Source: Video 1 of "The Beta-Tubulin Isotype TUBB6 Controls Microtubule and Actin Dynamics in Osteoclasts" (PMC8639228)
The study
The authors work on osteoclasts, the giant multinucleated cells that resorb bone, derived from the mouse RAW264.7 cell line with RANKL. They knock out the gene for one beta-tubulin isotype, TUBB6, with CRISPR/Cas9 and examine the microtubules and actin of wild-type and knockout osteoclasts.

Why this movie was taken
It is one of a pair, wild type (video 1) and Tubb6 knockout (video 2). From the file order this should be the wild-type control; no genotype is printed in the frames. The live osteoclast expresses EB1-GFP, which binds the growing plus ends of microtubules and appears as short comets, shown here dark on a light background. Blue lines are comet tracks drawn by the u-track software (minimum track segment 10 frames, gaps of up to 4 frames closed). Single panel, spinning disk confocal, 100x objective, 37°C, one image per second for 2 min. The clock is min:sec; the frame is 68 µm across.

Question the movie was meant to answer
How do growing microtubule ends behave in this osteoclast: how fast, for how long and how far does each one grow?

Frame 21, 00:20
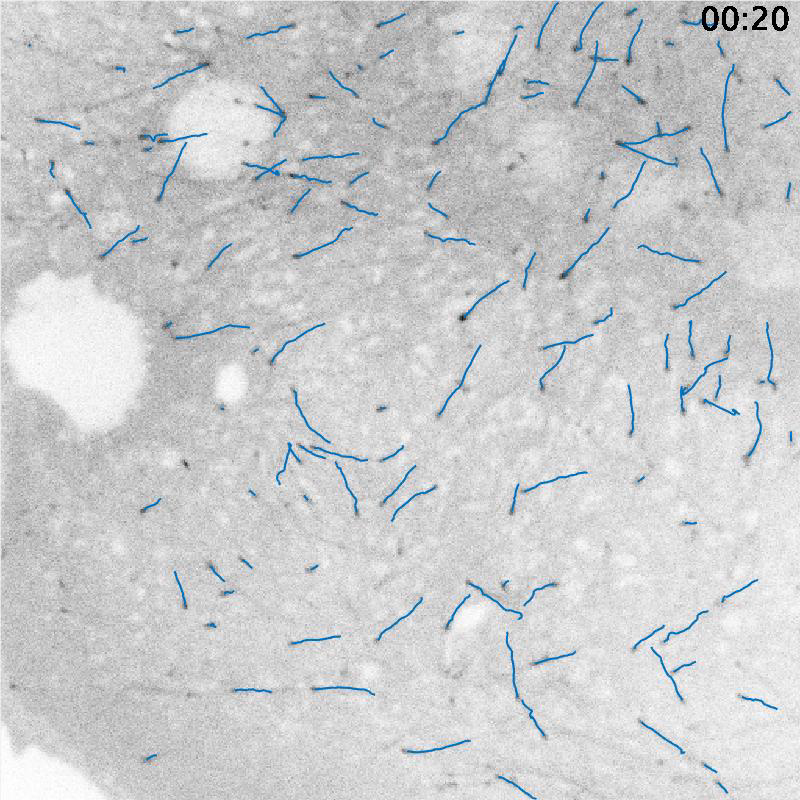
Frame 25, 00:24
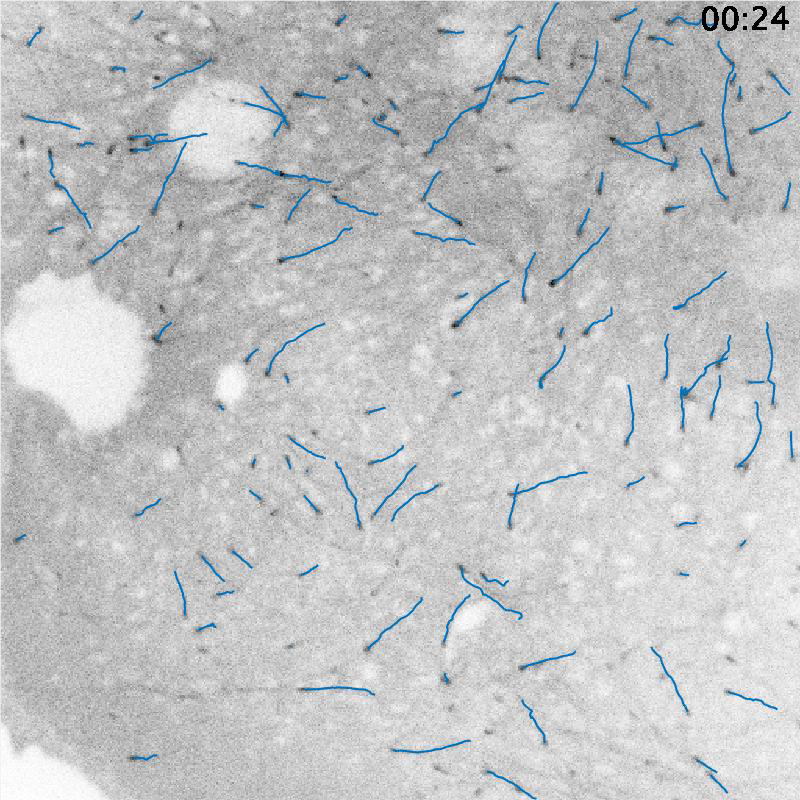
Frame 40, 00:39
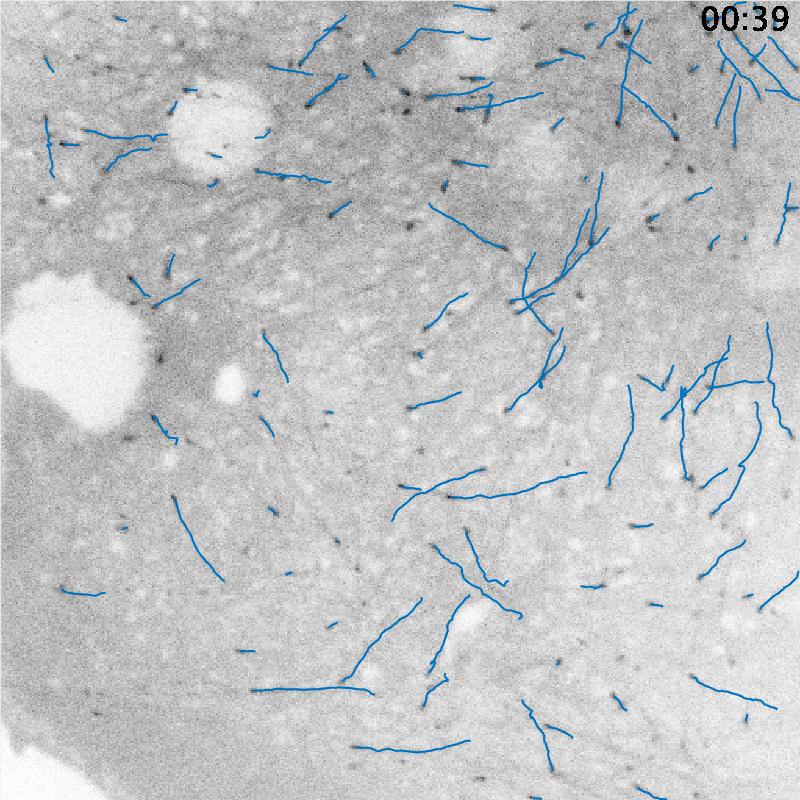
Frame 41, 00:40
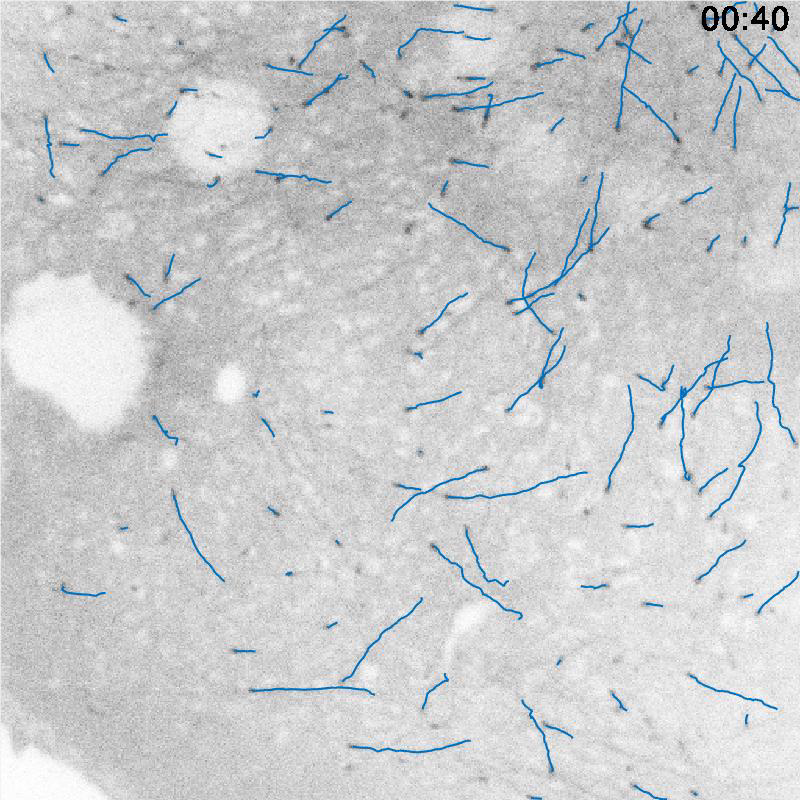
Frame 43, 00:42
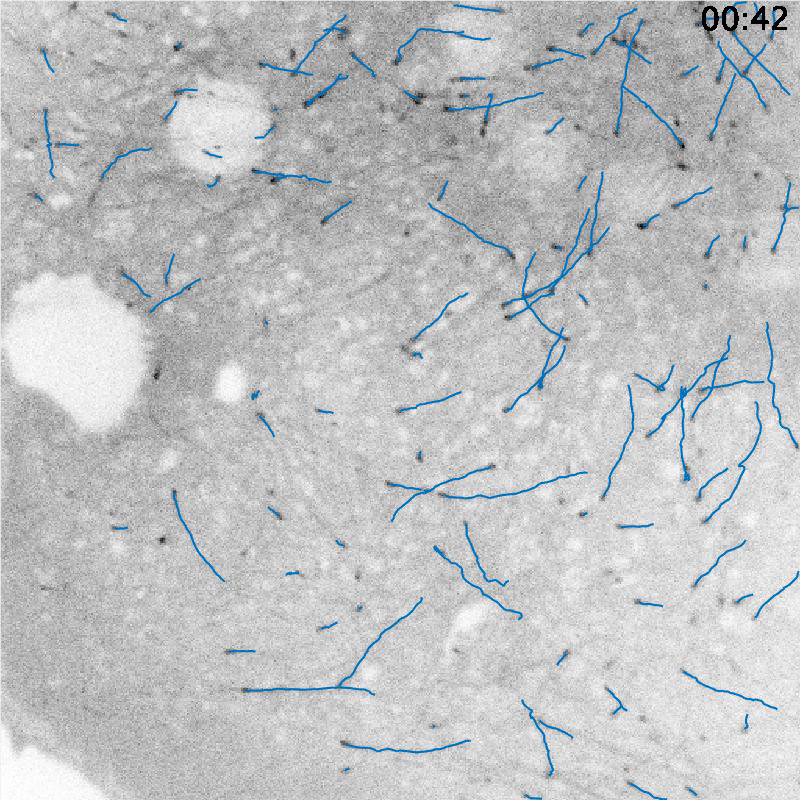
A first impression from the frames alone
A persistent junction where many growth paths meet. Seen: for about a minute, several tracks start, end or cross within a small spot in the right-central cytoplasm. They leave it downward, up and to the right, and toward the upper left, making a star-like junction while crossings elsewhere are short-lived. Inference: this could be a local nucleation or anchoring site (Golgi fragment, centrosome cluster or gamma-tubulin site) or a crossroads of older bundles reused by successive ends. The tracker may also join different comets where they meet and so prolong the displayed lines. The notes describe shared paths but not this hub.

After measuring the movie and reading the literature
Star of microtubule tracks is a drawing effect
A star of blue track lines that looks like a lasting hub in one bone-resorbing cell is best explained by a few growing microtubule ends crossing one spot at different times, because the lines stay on screen afterwards; no clear excess of new ends was measured there, although a weak source hidden under the lines cannot be excluded.

What cannot be tested comes first. No label for microtubule walls or nucleation sites is present, and the movie exists only with lines drawn over the comets. The cause of a junction cannot be shown directly, and everything below concerns one spot in one cell.

Seen: near x=683, y=390, five drawn tracks form a star. At least three connected branches persist about 60 s and four about 44 s. Such drawn stars are common: video 1 has 89 overlapping grid points with three branches for 40 s or more, and the knockout movie has 20 with four, against 8 here.

The lines are a memory, each kept until its track ends. I masked them and re-tracked the comets, obtaining speeds near the paper's. Within 18 px of the spot in frames 18-82 there were one or two births, against a regional mean of 1.0-1.2. With tolerance for position, four tracks touched it, as many as at 48-61% of nearby maxima and the same as after shuffling.

Sensitivity limits this. Planted on cleaned frames, comets were easily found. Planted before the lines were blanked, only about half the added births were recovered, because lines cover 39% of the disc. A strong source should still have shown (eight planted births gave 5-7 counted), but a weak one of one to three starts is not excluded. Two counts lean the other way: 3 passages at one radius and threshold, reached by 9% of random positions, and 3 births at one threshold, matched by 19% of maxima.

Individual comets visit at different times. The downward one came from above at frame 9. One arrived from the upper right at 16 and one from the right at 25-26; two left at 27-29; another crossed from the right at about 44-57. Two arrivals can account for two departures, without a birth. I first thought the lower-left limb was a proven swap of identity. A continuity test did not support this: the comet from the right continues west with a 10 degree turn and would need 69 degrees for the lower left. The upper-left line probably mixes two comets, but that is inference: 0 of 5 limbs is a proven mislink.

The source paper gives only speed, lifetime and length; Figure 3B shows this field without marking a hub. Real nucleation sites in these osteoclasts are known at nuclear envelopes and centrosomes (PMC12863296). Here staggered crossings plus persistent lines are enough, at about 80%. Nothing new in biology remains.

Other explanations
1. Local nucleation or anchoring site, about 7%. For: two comets part at frames 27-30; k=5 with tolerance gives 3 births, matched at only 19% of regional maxima; about half of planted births are missed, so a weak source of one to three starts is not excluded. Against: two arrivals (A, E) can account for two departures; B and C come from outside; no standing EB1 focus or burst. The faint stripe at the spot appears only while lines cover it (about frames 18-80), consistent with overlay residue.
2. Crossroads of old bundles reused by successive ends, about 10%. For: C runs roughly horizontally through the spot, other comets lie on that row at frames 32-33 and 43-44, and a later comet follows part of B's path lower down. Against: touching tracks match the shuffle. Untested: no lattice label.
3. Star built mainly by mislinked tracks, about 3%. For: D probably mixes comets. Against: B and C are largely continuous, and the A test does not prove a swap.
4. Splice or brightness artefact: frame-to-frame change is steady apart from small steps; it does not explain the star. Drift was judged by eye only.

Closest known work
PMC12863296 (opened in passages) is nearest: RAW264.7-derived osteoclasts have nuclear-envelope and centrosomal nucleation sites, with EB1 asters at gamma-tubulin foci after nocodazole washout. Same cell type and the kind of site the reader proposed; differs in being fixed and labelled, and here no focus of comet births was measured. PMC8639228 (source, opened): the same tracks, without spatial analysis. PMC7725499 and PMC10681980 (abstracts only): nuclear-envelope nucleation and centrosome clusters in osteoclasts. Nothing is left as new biology. Two searches found no paper on this overlay effect.

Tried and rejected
My own earlier claim of a proven identity swap (E's comet drawn as the lower-left limb of A) was tested and withdrawn. My first positive control was too easy, since comets were planted after cleaning; the stricter one halves the stated sensitivity. A check returned nothing and was rerun smaller as a check. A check stopped before its shuffle; its partial count, using whole track lengths, went somewhat the other way: 6 touching tracks at the hub, reached by 7% of regional points, but with a maximum taken at the hub and not at the comparison points; a check applies the same maximum to both. At R=25, k=4, the 3 passages were reached by only 9% of random positions, the one count leaning towards a crossroads; at k=5 it was 58%. Over the whole movie the spot has 10 touching tracks and 3 births against 95th percentiles of 12 and 6. The lower knot at (686,478) has 9 touching tracks, the regional maximum, and 4 births, and equals the shuffle median maximum. My tracker breaks slow or hidden comets, such as C in the hub.

